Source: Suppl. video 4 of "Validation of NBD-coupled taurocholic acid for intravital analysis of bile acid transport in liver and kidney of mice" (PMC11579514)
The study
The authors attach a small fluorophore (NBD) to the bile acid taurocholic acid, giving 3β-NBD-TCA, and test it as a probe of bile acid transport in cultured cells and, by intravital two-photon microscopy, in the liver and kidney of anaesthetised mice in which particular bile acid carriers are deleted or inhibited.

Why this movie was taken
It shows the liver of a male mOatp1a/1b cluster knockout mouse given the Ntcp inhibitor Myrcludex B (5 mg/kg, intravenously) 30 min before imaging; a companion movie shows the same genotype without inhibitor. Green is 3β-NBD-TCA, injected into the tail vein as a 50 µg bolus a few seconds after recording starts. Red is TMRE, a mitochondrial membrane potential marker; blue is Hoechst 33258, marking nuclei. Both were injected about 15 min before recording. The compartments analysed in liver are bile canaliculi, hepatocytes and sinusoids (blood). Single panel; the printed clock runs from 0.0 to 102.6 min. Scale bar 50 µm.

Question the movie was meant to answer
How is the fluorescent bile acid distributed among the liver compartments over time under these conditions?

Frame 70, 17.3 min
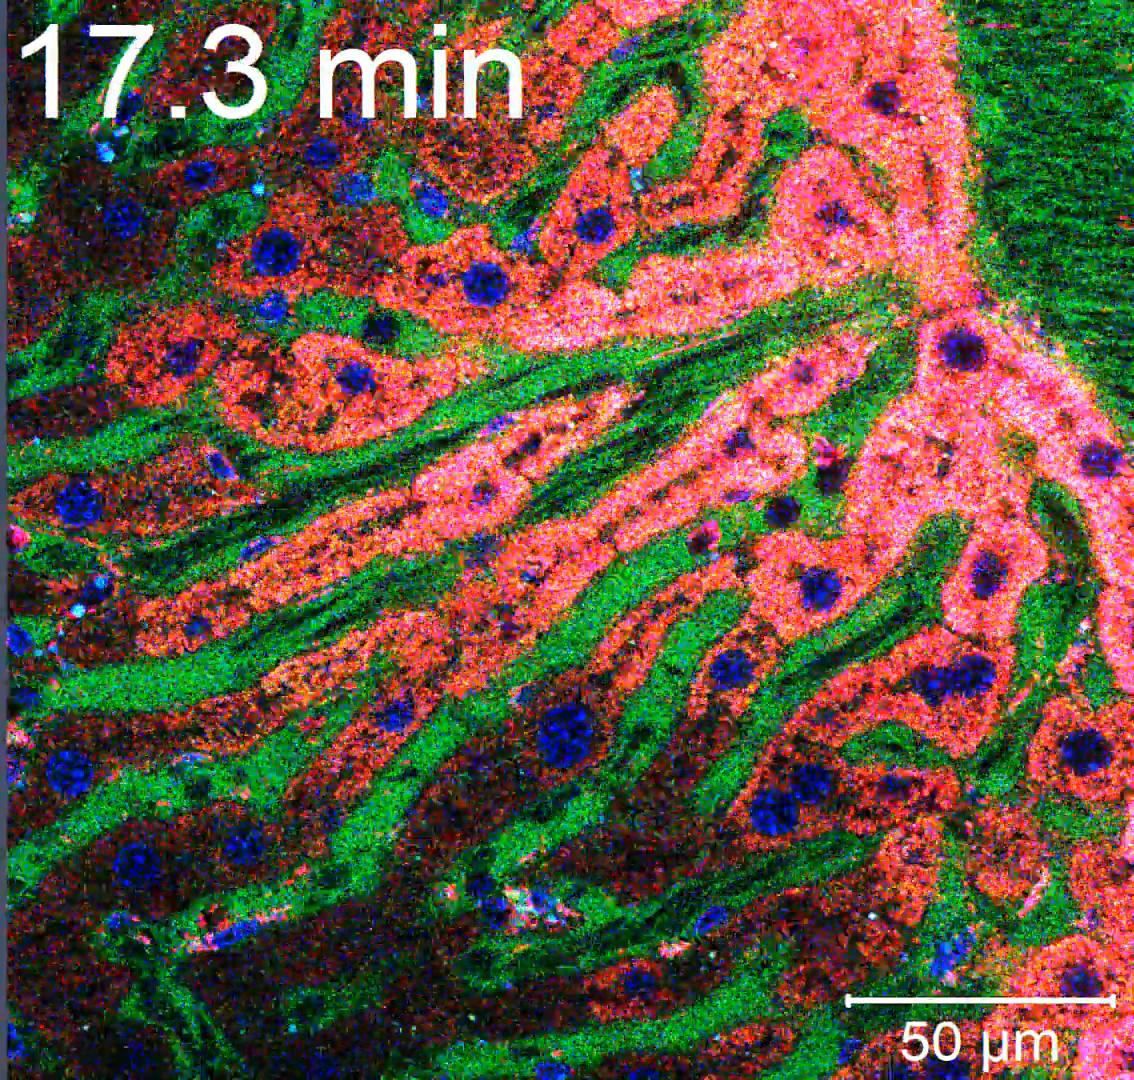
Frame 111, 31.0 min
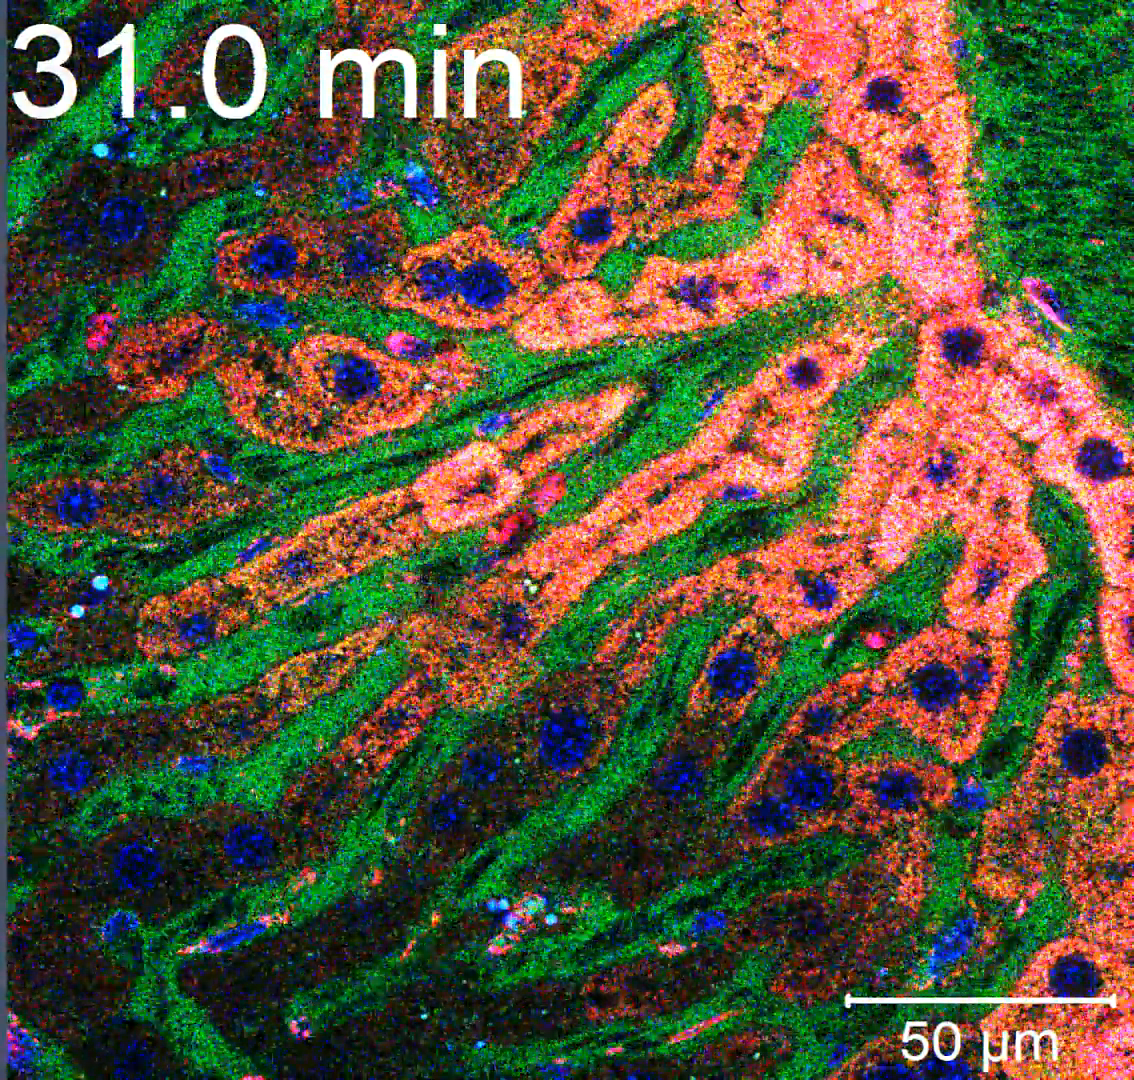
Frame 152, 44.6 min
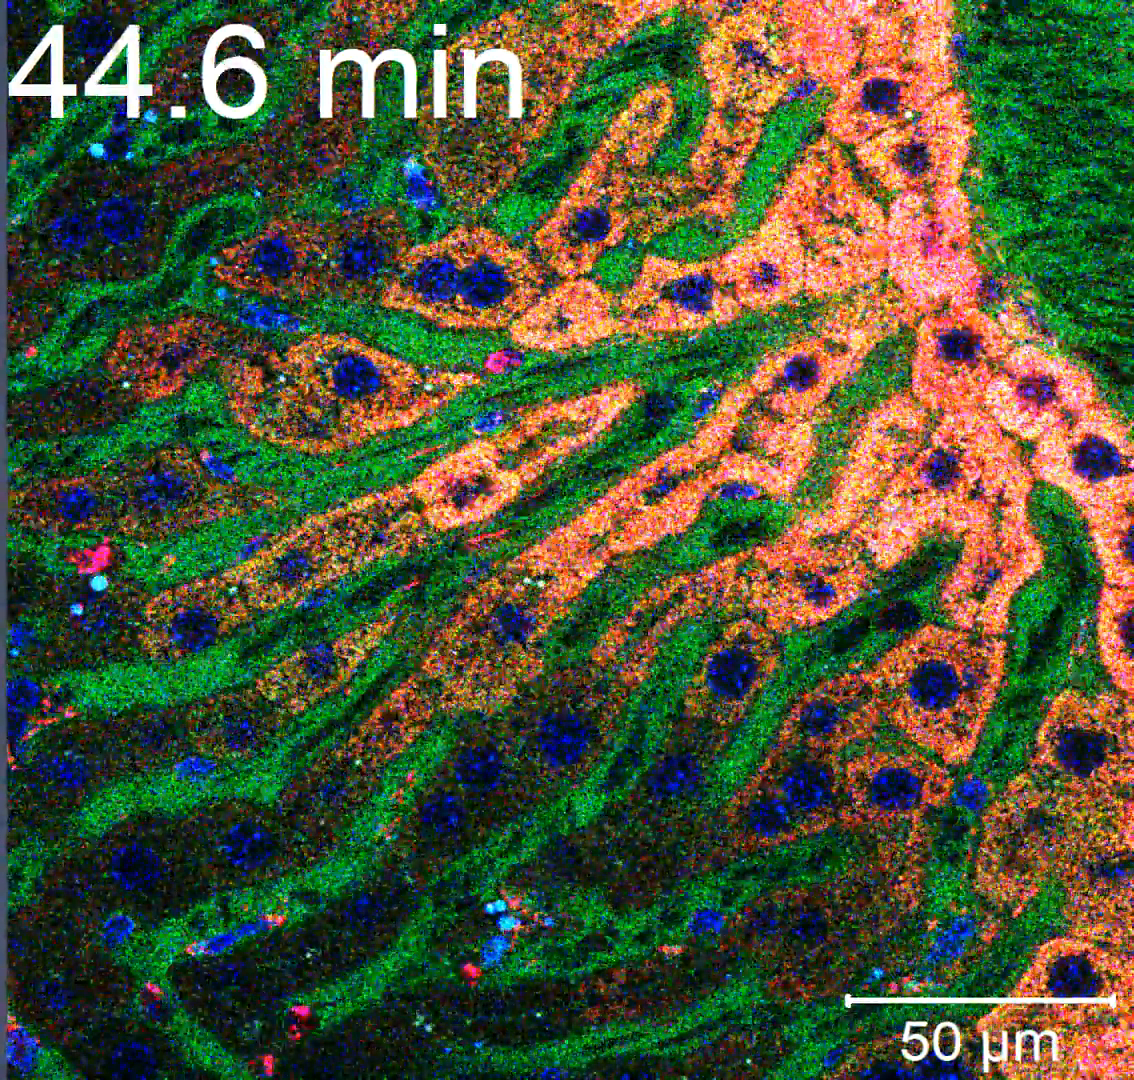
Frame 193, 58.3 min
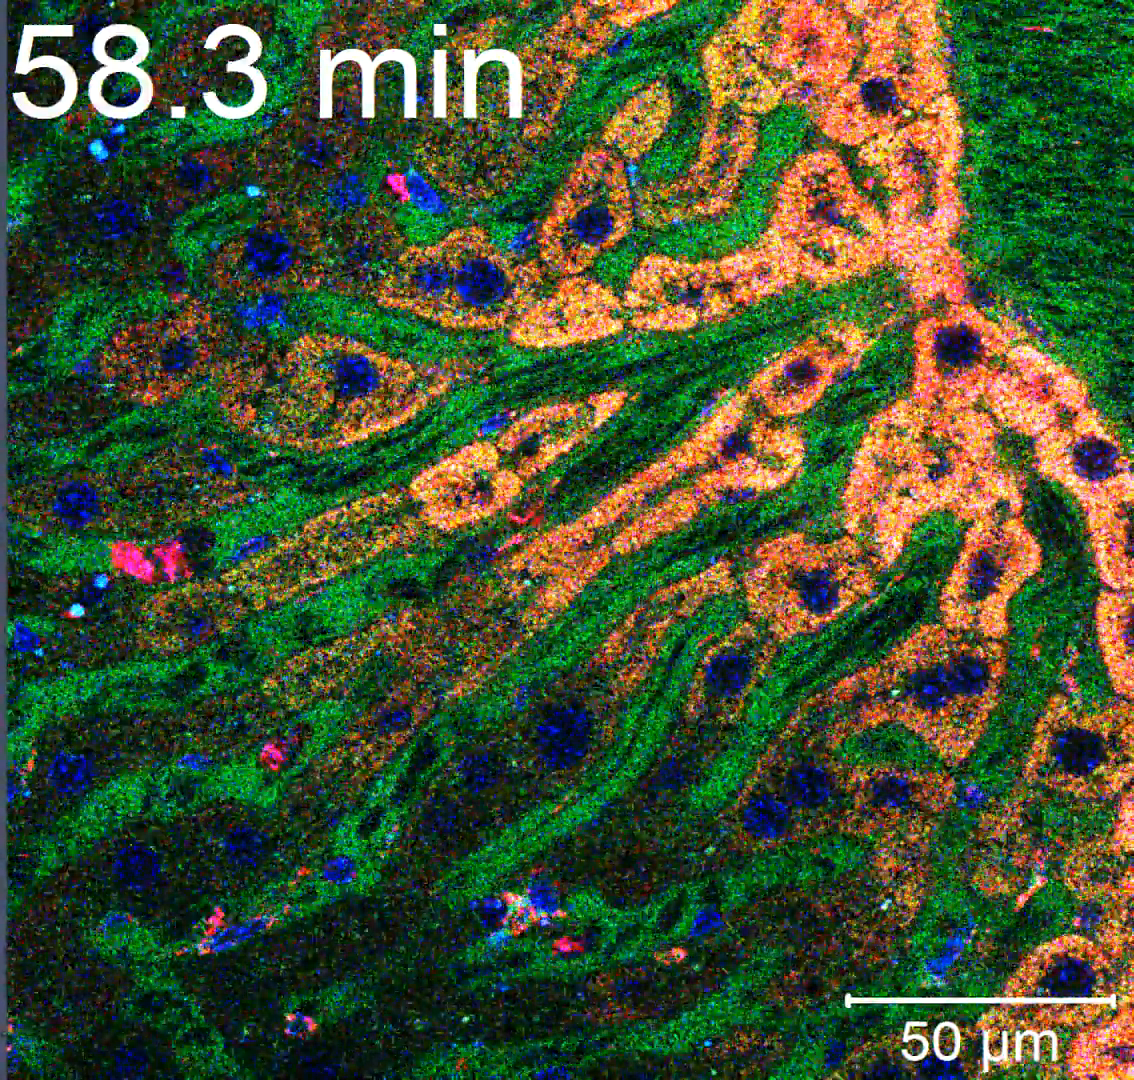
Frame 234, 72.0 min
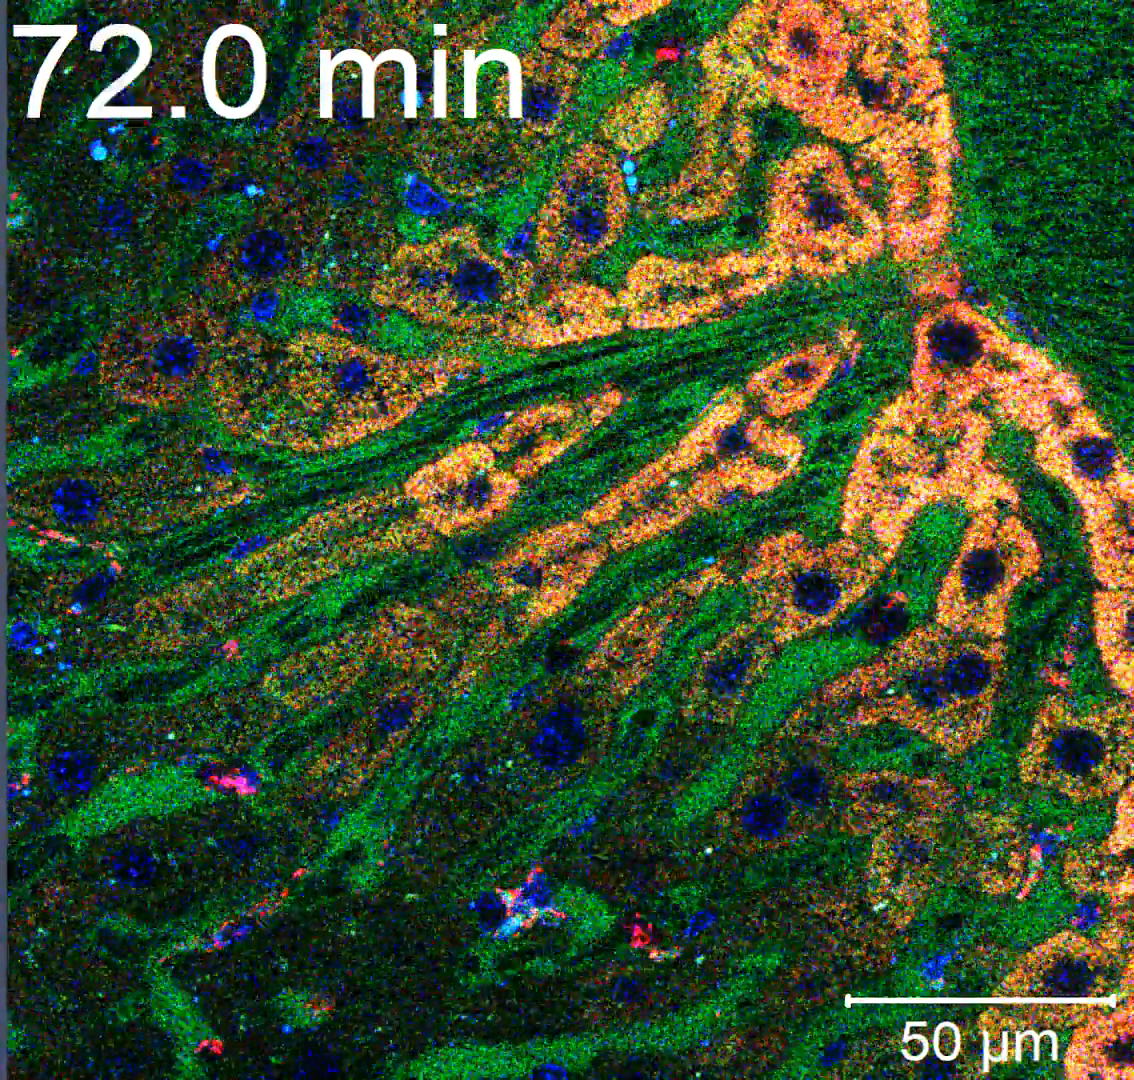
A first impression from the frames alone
Repeated leukocyte displacement toward the presumed inflow vessel, well before the late example in the notes. Seen: TMRE-positive round cells occupy positions successively closer to the vessel in one sinusoid from 25.0 to about 34 min, and again in the next sinusoid from 53.0 to 56.0 min and from 59.3 to 62.3 min. If these are the same cells, the spacing implies roughly 5-10 µm/min. Inference: with the late event at 90-96 min this makes a recurring bias, against the stream if the vessel is a portal venule. It could reflect upstream crawling guided by shear or a periportal chemokine cue. Sparse sampling means cell identity between sheets is not proven, and at least one cell moved the other way late on.

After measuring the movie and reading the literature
Blood cells crawl both ways in liver vessels
In living mouse liver, bright cells that are probably white blood cells crawl inside the smallest vessels, some against the blood stream, but others just as visibly crawl with it, so a true upstream preference is at most modest and unproven.

The test that matters went against the strong reading: once fast cells are kept, movement in this movie is nearly balanced. Two needed tests could not be run: blood flow in the same sinusoid during crawling, and cell identity by reporter.

What is seen. Bright TMRE-positive cells inside sinusoids do advance toward the large vessel at the stated times. Viewed every second frame they move in small continuous steps, at about 4-10 µm/min. The longest single example covers 52 µm in 9 minutes. The dye bolus fills sinusoids from the large vessel outward, so these cells moved against the flow direction measured at the bolus. Calling the vessel portal, and assuming flow stayed the same, is inference.

Is there a bias? With strict linking, 17 of 26 tracks approach the inflow, 5 leave and 4 are flat; all four liver movies pooled give 50 toward and 20 away. Grouping by sinusoid path keeps this, 23 to 7. But the strict limit on step size turned out to lose cells. With a looser limit the main movie gives 26 toward and 24 away, and paths 25 to 19 over four movies. I looked at the longest away tracks to see whether they were linking errors: at least four of six are real cells travelling downstream, while at least one is a false link. Bright tracks under the looser limit give 32 to 22 here and 68 to 42 pooled.

Some imbalance may remain. The tracking-free pair test in the wild-type mouse given Myrcludex B stays at 0.66-0.82 toward, but the untreated wild type is near even and this movie sits at 0.55-0.57. Slow tracks lean upstream, 49 to 25, and fast ones do not, 19 to 17, but that split was made after the fact and speeds do not differ significantly by direction. Tracks share sinusoids and each movie is one mouse.

The best reading is bidirectional crawling of adherent leukocytes with at most a modest upstream excess. No cause was tested.

The source paper does not discuss these cells in the passages, Figures 5 and 6 or the supplement searched. Reviews I opened already describe hepatic iNKT cells crawling in sinusoids at about 10 µm/min, randomly and independent of flow, which fits what is seen. Upstream crawling is known for other settings. Only the possible small net excess would be new, and it needs per-sinusoid flow and more mice.

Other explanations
1. A true upstream preference of slow crawlers, by shear sensing or a periportal cue (25%). For: pooled slow tracks (under 7 µm/min) 49 toward / 25 away against 19/17 for faster ones; suppl. video 2 pair test. Against: main movie 26/24 or 32/22 depending on linking; suppl. video 1 null; paths 25/19 with loose linking. The slow/fast split was chosen after seeing the data, and the speed difference is not significant.
2. Separate arrivals joined by sparse frames (under 5% for the named cells): every-second-frame views show small continuous steps.
3. Outflow vein, so cells drift with the stream (under 3%): dye fills from the vessel outward.
4. Drift (under 1%): a check.
5. Response to prolonged imaging or injected dyes: not testable, all movies share them.

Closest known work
PMC4438604 (passages read), nearest: hepatic iNKT cells crawl on the sinusoid lumen at about 10 µm/min, at random and independent of blood flow. Same: intrasinusoidal crawling both ways, similar speed. Differs: cell type unknown here; a modest upstream excess is possible.
PMC7527534 (passages read): review; iNKT crawling without directional bias, effector and resident T cells crawl too.
PMC10651737 (passages read): upstream migration through LFA-1 on ICAM-1, mostly in vitro, some tissues; no liver case in the passages read.
PMC6527389 (abstract only): CD4 T cells go upstream on ICAM-1.
PMC1073691 and PMC11630812 could not be opened.
Left as new: only the possible net upstream excess, which is unproven.

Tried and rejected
My first draft claimed an upstream preference from tight linking (17/5; 12/0 over 15 µm). It was withdrawn: with loose linking the over-15 µm tracks are 20/14 and the away cells are visibly real. Filtering loose tracks did not restore the bias: straightness above 0.6, 12/10; brightness above 110, 16/13; few big steps (at most 10%), 12/6. A simple rule that downstream crawlers are faster was tested and is not supported (p=0.15; main 0.36). The local dye map was too noisy (13/9); the fitted inflow point was adopted after seeing that, and its fit is weak in suppl. video 3 (r=-0.49). Large-vessel streak tilt was fairly steady but of low coherence, 0.12-0.18, so no real test of later flow. Red-cell flow in the same sinusoids, and cell reporters, could not be tested. A first batch run returned nothing.

